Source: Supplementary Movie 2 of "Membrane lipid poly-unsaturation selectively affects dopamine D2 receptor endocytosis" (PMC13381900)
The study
The authors enrich membranes of cultured cells with polyunsaturated fatty acids, DHA (ω3) or DPA (ω6), and test what this does to the D2 receptor (D2R) and its trafficking when an agonist is added.

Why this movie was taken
It is the DHA condition (30 µM, 24 h) of a set of three; the others are the ethanol control and DPA. It shows a live HEK-293 cell expressing SEP-D2R (left), β-arrestin2-mCherry (right) and untagged GRK2, in greyscale. SEP is a GFP variant that fluoresces at extracellular pH 7.4 but not at endosomal pH 5.5. TIRF microscopy shows only the plasma membrane and about 100 nm next to it. The agonist quinpirole (10 µM) is added 120 s after the start; the label "+QPL" marks it. Methods give one frame every 2 s for 10 min, matching the 300 frames. There is no printed clock. Scale bar probably 5 µm (as in the related figure).

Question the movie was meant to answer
In a DHA-treated cell, what do the receptor and β-arrestin2 signals at the plasma membrane look like before and during agonist application, in space and over time?

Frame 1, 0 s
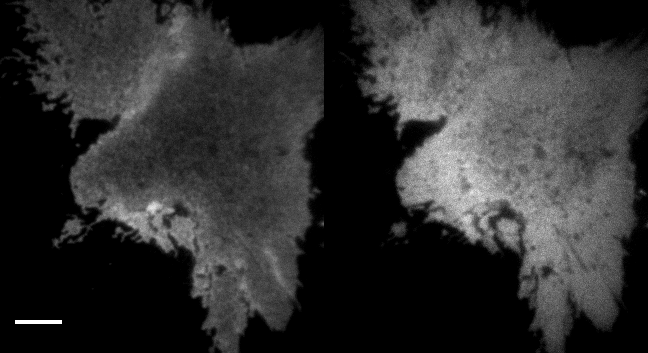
D2R is a Gi/o-coupled dopamine receptor, and this HEK-293 cell holds it in its plasma membrane ready for an agonist. In the usual scheme, quinpirole activates the receptor, Gβγ helps bring GRK2 to the membrane, and β-arrestin2 leaves the cytosol to bind the receptor and link it to clathrin-coated pits for endocytosis. GRK2 promotes this step strongly, although in HEK-293 cells D2R does not need to be phosphorylated to recruit arrestin (PMC10605370). DHA has had 24 h to enter membrane phospholipids, so the experiment asks whether this lipid change alters receptor clustering, arrestin recruitment or internalization. SEP reports receptors facing the neutral medium and dims in acidic endosomes, while β-arrestin2-mCherry should brighten, probably in spots, if it is recruited.

The system is now at rest, without agonist. SEP-D2R shows no clear array of puncta, but it is dimmer under the middle of each cell than near the edges, and denser along the border with a probable neighbour and at the ragged, folded margin. β-arrestin2 is diffuse and shows neither the border band nor the same central dimming, so extra membrane at the border is likelier than local activation. Small dark gaps occur in arrestin, the larger ones also in SEP-D2R, probably organelles excluding cytosol and places where the membrane lifts off the glass.

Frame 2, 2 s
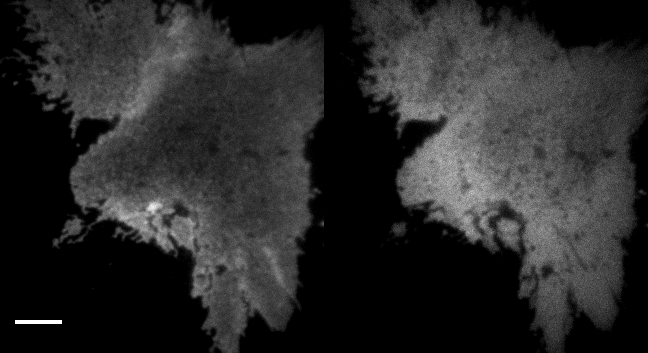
The system is still at rest, and two seconds without agonist bring no visible redistribution of either protein. SEP-D2R keeps its diffuse pattern and its denser border and folded margin, with no new puncta, so receptors are not visibly clustering or being internalized.

β-arrestin2-mCherry dims noticeably, but it does so across both the main cell and its probable neighbour, and the small dark gaps and cell outlines stay in place. A real departure of arrestin from the membrane zone would be unlikely to occur so evenly and without a stimulus, and lift-off from the glass should also have dimmed the receptor signal. The drop is more probably mCherry bleaching or entering a dark state at the first exposures, or a change in illumination. Arrestin recruitment is therefore best judged against the level just before quinpirole, not against the first frame.

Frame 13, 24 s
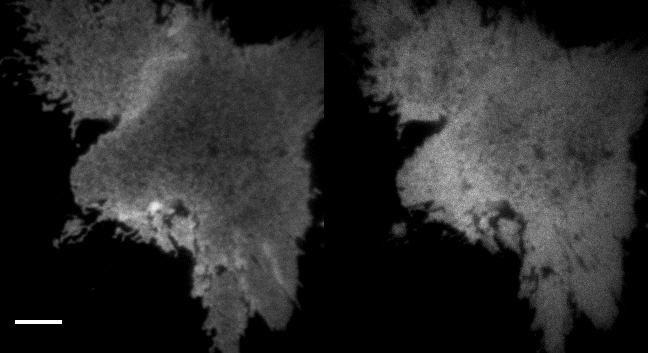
The cell is still unstimulated, and its surface receptor signal begins to rise. SEP-D2R brightens by roughly 10–20% under the middle of the main cell and of its probable neighbour over these 22 s, while the lower lobe barely changes. β-arrestin2 in the same places stays level, so the membrane settling closer to the glass is not a sufficient explanation unless it affects the thin membrane layer more than the cytosol. The fluid in the narrow cleft under the cells could be becoming less acidic, which would brighten SEP, or receptors could be arriving from elsewhere; both are guesses.

At the contact with the probable neighbour, the upper end of the SEP-D2R-rich band resolves into a thin, sharp-edged line without a matching arrestin line, probably a membrane fold or the edge of an overlapping lamella. SEP-D2R stays finely mottled, with no lasting puncta, and β-arrestin2 remains diffuse and steady after its initial drop. Under DHA, the unstimulated cell therefore shows no visible receptor clustering or arrestin recruitment so far.

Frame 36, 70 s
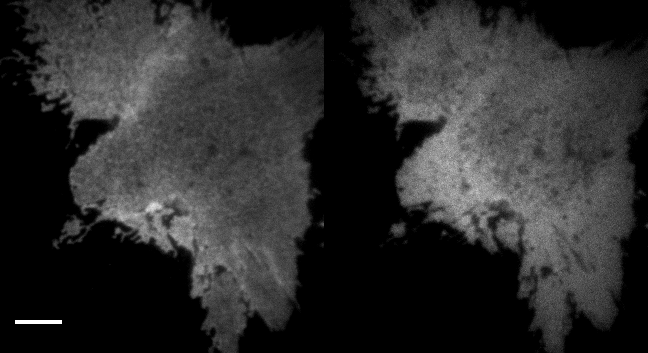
The cell is still unstimulated, and its surface SEP-D2R signal keeps rising under the cell body without any sign of receptor signalling. Over these 46 s it gains roughly another 20% mid-cell and in the probable neighbour, while β-arrestin2 in the same places is level. The contact band itself does not lose receptor; its SEP-D2R signal is steady to slightly higher, and it looks fainter only because the membrane beside it catches up. A less acidic cleft under the cell, or receptors spreading or being delivered there, would each fit.

The thin line at the upper end of the band loses its sharp edge, and in the lower lobe the single bright ridge gives way to several fine, roughly parallel streaks. Both fit folds or overlapping lamellae flattening and shifting, probably driven by cortical actin. A small dark spot becomes clearer in the receptor layer near the upper margin, probably where the membrane lifts slightly from the glass. SEP-D2R stays finely mottled and β-arrestin2 forms no lasting puncta, so the baseline still shows no visible arrestin recruitment or clustering.

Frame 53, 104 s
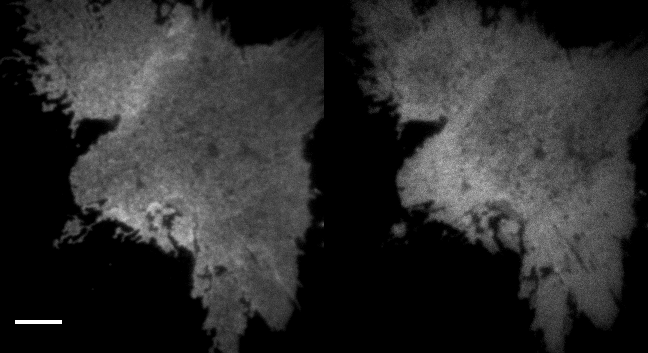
The cell is still at rest, 16 s before quinpirole, but its surface receptor signal is not yet level. SEP-D2R gains about another 15% under the middle of the main cell, which is now roughly half as bright again as at the start, while β-arrestin2 there has hardly changed since its first-frame drop. The pre-agonist baseline is therefore steady for arrestin and drifting upward for the receptor, so a later small fall in SEP-D2R must be read against a moving level.

At the ragged, folded margin, the brightest SEP-D2R patch fades and the gaps around it become more distinct. β-arrestin2 is excluded from gaps at the same place, so folds loosening and lifting off the glass are likelier than internalization. The streaks in the lower lobe weaken, and the dark spot near the upper margin becomes fainter, as expected if that membrane settles back. β-arrestin2 shows a faint, smooth brighter line along part of the contact band, better explained by overlapping or closer-lying lamellae than by recruitment. Neither protein forms lasting puncta.

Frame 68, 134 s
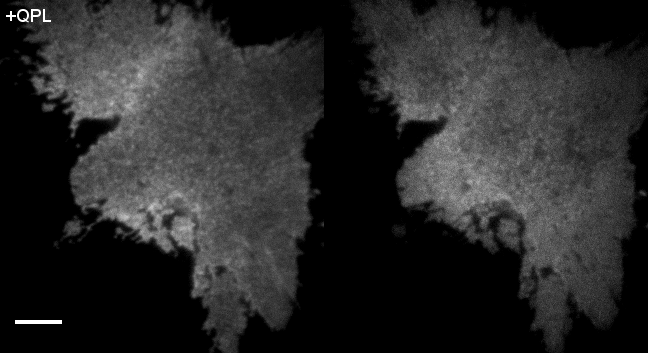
Quinpirole now appears to be activating D2R, and receptor and arrestin start to cluster together within seconds. Both images soften at 120 s, probably a focus disturbance from the drug addition. From 124 s SEP-D2R's fine mottling gives way to many small bright puncta across the adherent membrane, and they multiply to 134 s. They appear while the mid-cell gaps are still blurred, so sharper focus alone does not explain them. β-arrestin2 becomes finely granular at the same sites: by 134 s about nine in ten of the brighter receptor puncta overlie locally raised arrestin, more than before agonist. This probably reflects active receptors binding arrestin with the help of GRK2 and gathering at clathrin-coated pits, although clathrin is unlabelled.

β-arrestin2 does not brighten overall; it falls about 15% across the whole cell, while SEP-D2R falls by only about 5–8%. Because the fall is so even, focus or illumination is likelier than arrestin departure. Recruitment is therefore judged from the puncta, and it is modest so far. Puncta this bright still face neutral medium, so receptors are grouping but not yet visibly internalized.

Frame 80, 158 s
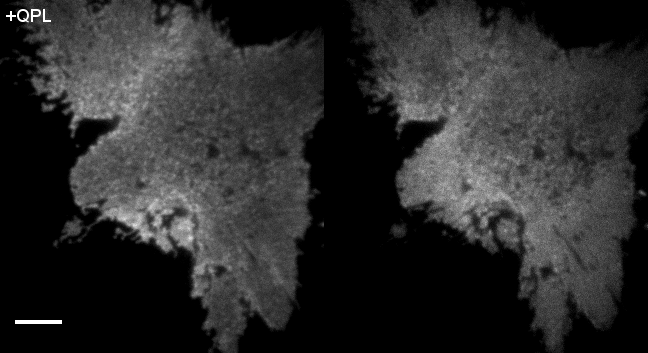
About half a minute into quinpirole, D2R and β-arrestin2 are still gathering at shared sites on the membrane. Bright receptor puncta increase by about half between 134 and 158 s, arrestin puncta become clearly more distinct, and almost every bright punctum of either protein now lies on a local rise in the other. Arrestin's overall level also starts to recover from its dip after about 148 s. This fits continuing recruitment to receptor clusters, although refocusing adds some contrast.

The mid-cell gaps, present in both proteins since before agonist and blurred at 120–140 s, become sharp again and by 158 s are darker relative to their surroundings than just before quinpirole, in SEP-D2R and β-arrestin2 alike. They are about 1 µm or more across. Endocytosis at one coated pit would remove a much smaller spot of receptor and would not exclude cytosolic arrestin, so stronger local membrane lift-off is likelier. Its cause is unclear: Gβγ-linked actin changes or the disturbance of adding drug are both guesses. Away from the gaps, SEP-D2R shows no clear loss.

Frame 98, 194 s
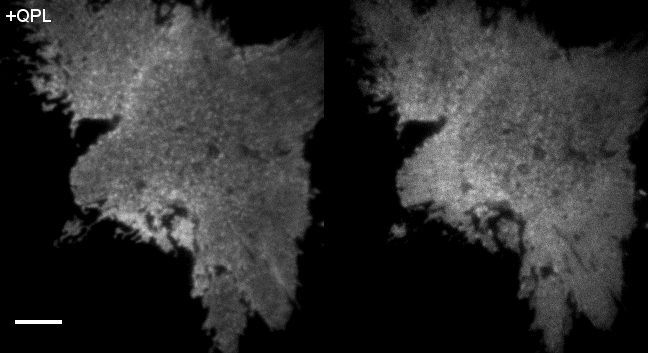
More than a minute into quinpirole, D2R remains clustered at the surface and arrestin at the membrane recovers. β-arrestin2 rises by roughly 10–15% over these 36 s, back to about its level just before agonist, and SEP-D2R rises slightly too. Because both rise broadly, part of this is probably focus or illumination returning, but the number of bright arrestin puncta also grows and nearly all of them overlie receptor puncta. Recruitment is therefore still building, though the arrestin puncta stay weak against the bright cytosolic pool.

SEP-D2R's small puncta remain scattered over the central membrane and stand out a little more along the contact band. Receptors in bright puncta still face neutral medium, so they are probably held in clusters or coated pits, and any endocytosis is too small to see or is balanced by receptors returning.

The mid-cell gaps become shallower again in both proteins after about 170 s, supporting lift-off and resettling over receptor removal. At the folded margin, the gaps around the membrane island rearrange in both, so local remodelling continues there.

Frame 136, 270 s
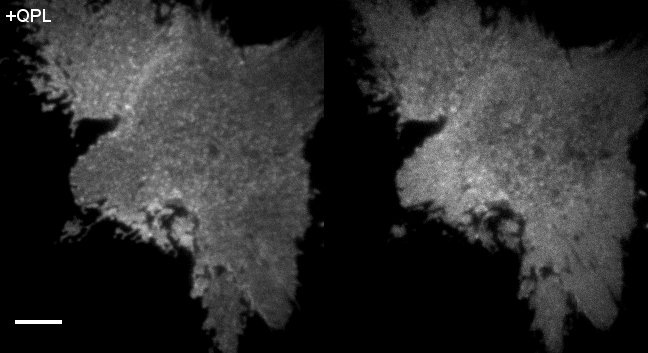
D2R remains clustered at the surface two and a half minutes into quinpirole, and its puncta are now at their most numerous. Bright SEP-D2R puncta increase by about a third since 194 s while bright arrestin puncta hold level, and nearly all receptor puncta still coincide with raised arrestin. Receptor clustering therefore continues slowly, whereas recruitment has levelled off. One pair stands out on the contact with the probable neighbour, near the notch: SEP-D2R brightens there from about 220–230 s and is strongest near 270 s, with a weaker β-arrestin2 punctum at the same place throughout. This fits arrestin bound to a receptor cluster, perhaps at a coated pit, although a small fold could brighten both.

The contact band sharpens again toward its upper end, smoothly rather than as puncta, probably from shifting lamellae. The mid-cell gaps have become shallow again, close to their pre-agonist depth, consistent with membrane resettling. SEP-D2R dims at the folded margin together with arrestin, so loosening folds are likelier there than endocytosis. Overall receptor signal is undiminished, so net internalization is not evident.

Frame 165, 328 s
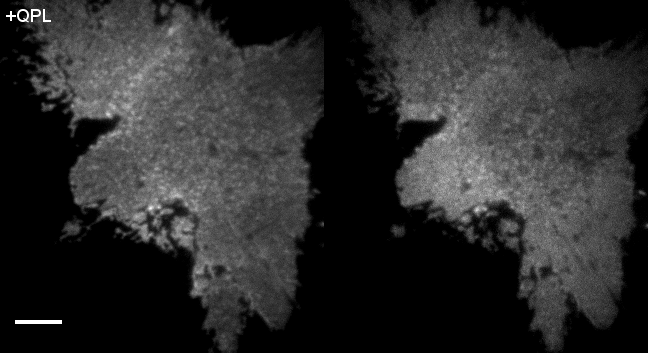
D2R remains in a clustered, surface-exposed state about three and a half minutes into quinpirole, and most clusters keep their places while a few prominent ones come and go. About nine in ten receptor puncta seen at 280 s are still raised above their surroundings 40 s later. The bright pair near the notch peaks around 278 s, stays visible at a lower level to about 315–320 s, and by 328 s is fading in both proteins together, after roughly 100 s. That would suit a coated pit that internalized and then left the evanescent field or acidified, but cluster dispersal or a flattening fold would look the same.

At the folded margin, gaps beside the membrane island widen, and from about 290–300 s a compact site brightens strongly in both SEP-D2R and β-arrestin2 to 328 s. Arrestin bound to a receptor cluster or bunched membrane could each explain it. The mid-cell gaps stay about as shallow as at 270 s. From about 300 s both signals begin to slip by a few per cent, too similar in the two to indicate endocytosis by itself.

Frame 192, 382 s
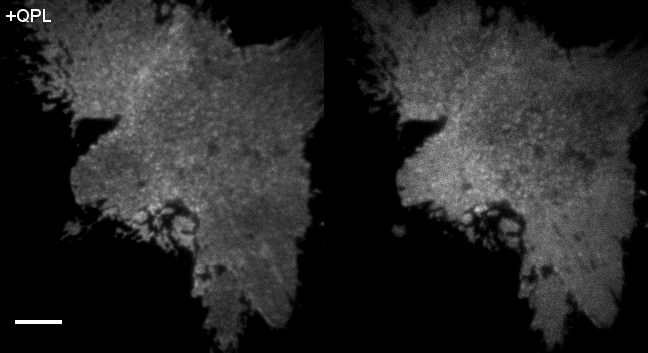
D2R remains clustered at the surface more than four minutes into quinpirole, while receptor and arrestin signals sink together. SEP-D2R falls about 6% and β-arrestin2 about 8% over this interval. In the rounded lobe below the notch both fall by about 8–10%, whereas SEP-D2R in the middle of the cell is unchanged. Because arrestin dims with the receptor, a small change in focus, illumination or membrane distance, or bleaching, is at least as likely as endocytosis; modest endocytosis in the lobe cannot be excluded. Bright puncta become somewhat fewer in both proteins but still pair closely, so recruitment is holding rather than growing. The bright receptor spots beside the notch fade from about 346 s.

At the folded margin, the compact SEP-D2R site weakens after about 332 s, but its β-arrestin2 partner stays bright. Because the folds around it are still rearranging, trapped cytosol or bunched membrane is as likely as arrestin holding receptors that are being internalized. The contact band becomes smoother toward its upper end and a faint streak returns in the lower lobe, both probably from shifting folds.

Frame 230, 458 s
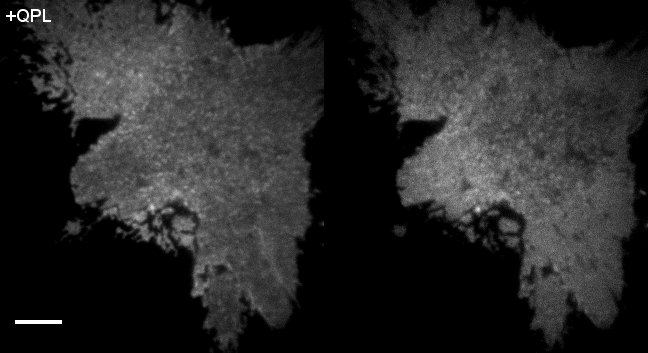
D2R is still clustered at the surface more than five and a half minutes into quinpirole, with no clear wave of internalization. Both signals have nearly stopped falling. Small SEP-D2R puncta persist across the central membrane, almost all with raised β-arrestin2 beneath them, and most stay in place for a minute or more. The rounded lobe stays dimmer than the membrane beside it without emptying further. Recruitment therefore looks modest and level.

At the folded margin, the compact site bright in both proteins since about 300 s persists and strengthens again: arrestin rises from about 425 s and SEP-D2R peaks near 460 s. Having lasted more than two and a half minutes, it looks less like a single ordinary coated pit and more like a long-lived arrestin-receptor cluster or bunched membrane; the movie cannot separate these.

The SEP-D2R-rich contact band spreads out and loses definition, while a thin line returns in the lower lobe from about 410 s and sharpens to 458 s. β-arrestin2 shows no matching bright lines, so shifting folds are likelier than signalling, and the band's fading is not good evidence of endocytosis.

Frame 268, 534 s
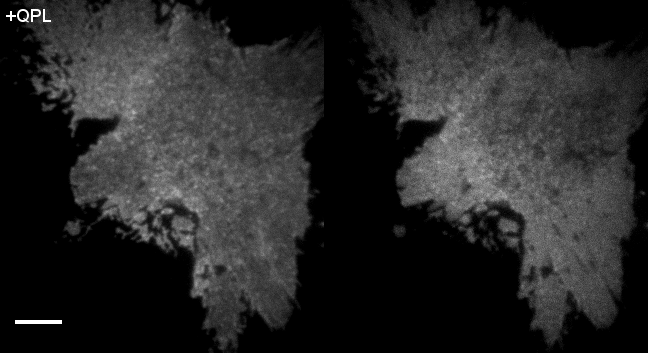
D2R stays clustered at the surface almost seven minutes into quinpirole, while the most prominent receptor-arrestin site comes apart. At the folded margin, the compact SEP-D2R and β-arrestin2 spots weaken together from about 490–500 s and are both gone by about 524 s, after more than three minutes. The surrounding folds barely change shape, which slightly favours a cluster over bunched membrane. Loss of both proteins together would fit internalization, but dispersal or a small flattening fold cannot be excluded, and the long life is unlike a simple, quickly internalizing pit.

Fine SEP-D2R puncta and modest β-arrestin2 granularity persist across the mid-cell and remain closely paired. SEP-D2R in the probable neighbour holds its level, so there is no sign of progressive surface loss there.

In the lower lobe, SEP-D2R and β-arrestin2 both brighten by nearly 10%, as expected if that membrane settles closer to the glass. The thin receptor line there softens, while short dark slits stay visible in β-arrestin2, probably from folds or slight local lift-off.

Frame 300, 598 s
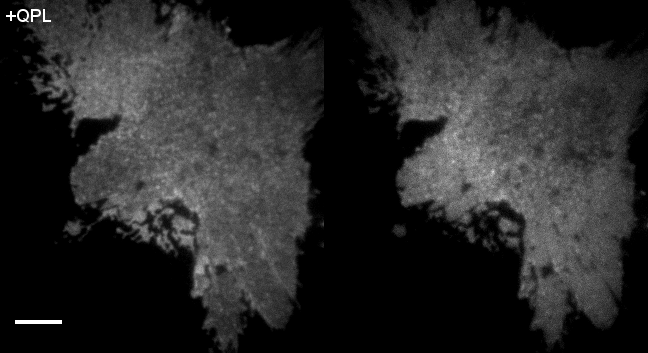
D2R remains largely at the surface almost eight minutes into quinpirole, with no late wave of internalization. SEP-D2R still forms small puncta across the mid-cell at nearly constant overall brightness. The rounded lobe is a little dimmer, and modest endocytosis, receptors moving away or bleaching would all fit. β-arrestin2 puncta are about as numerous as at 534 s; a few between the notch and the folded margin become more distinct by 588–598 s, and most of these lie on receptor puncta. Low-level recruitment therefore continues at shared sites, some of them probably new.

At the edge of the rounded lobe, an existing gap deepens from about 556 s in SEP-D2R and β-arrestin2 together, so local membrane lift-off is likelier than endocytosis. Thin receptor lines persist and shift in the lower lobe, probably refolding.

Overall, this DHA-treated cell shows rapid receptor clustering, modest arrestin recruitment to the same sites and little net surface loss. Balanced endocytosis and recycling could hide turnover, and one cell cannot establish a DHA effect.

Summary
Quinpirole should activate D2R, and β-arrestin2, helped by GRK2, should then bind it and link it to clathrin-coated pits. From 0 to 120 s neither protein formed lasting puncta, but SEP-D2R rose by about 60% under the middle of the cell while β-arrestin2 was level after an early, probably photophysical drop. After a focus disturbance at 120 s, SEP-D2R puncta appeared from about 124 s and multiplied to about 160 s, with fine β-arrestin2 puncta at the same sites. Arrestin's overall level dipped about 15%, recovered by about 200 s, and slipped again with the receptor signal from about 300 to 380 s. Mid-cell gaps, present from the start, deepened in both proteins to about 158–170 s and then recovered, probably membrane lift-off and resettling. Two prominent receptor-arrestin sites came and went: near the notch (about 220–330 s) and at the folded margin (about 300–520 s). Clusters persisted to 598 s, with no wave of internalization.

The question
The movie answers it largely for this cell. Before agonist (0 and 70 s), receptor unevenness follows the contact band, folds and a dim central zone that fills in, and arrestin is diffuse. During quinpirole (194, 382 and 598 s), SEP-D2R forms many small puncta across the adherent membrane, and almost all the brighter ones coincide with raised β-arrestin2, well above chance. Most stay in place for a minute or more. Arrestin shows no lasting net brightening above its level just before agonist, so recruitment is visible mainly as granularity. Surface loss is slight and could be bleaching, focus or endocytosis balanced by recycling. In the ethanol and DPA cells of the set, puncta also form within seconds and pair closely, and arrestin texture grows more: it roughly doubles or more, against about a third here, and overall arrestin brightens by over a third in the ethanol cell. With one cell each and different expression, this cannot establish a DHA effect.

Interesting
First, SEP-D2R rises before any agonist under the centre of both cells, without arrestin. The ethanol and DPA cells show a similar receptor rise, so DHA is not needed for it. A cleft under the cell becoming less acidic, or receptor delivery, are guesses. Confidence is high for the rise, low for its cause; test with stronger buffering, a surface label insensitive to pH, and photobleaching recovery.

Second, arrestin puncta are weak yet sit on nearly every bright receptor punctum (194 and 382 s). A large cytosolic pool may mask recruitment, or little arrestin binds per cluster. Confidence is high for the pairing, moderate for these explanations, and low that the sites are coated pits; test with labelled clathrin, arrestin-knockout cells and lower arrestin expression.

Third, the rounded lobe loses about a fifth of its SEP-D2R between just before agonist and 598 s, and arrestin there falls about 15%, while nearby membrane holds its receptor level. Shared dimming suggests focus or lift-off contributes, but the greater receptor contrast with nearby membrane leaves room for local endocytosis or receptors moving away. Confidence is low; test with brief acid and ammonium chloride pulses and a membrane marker.

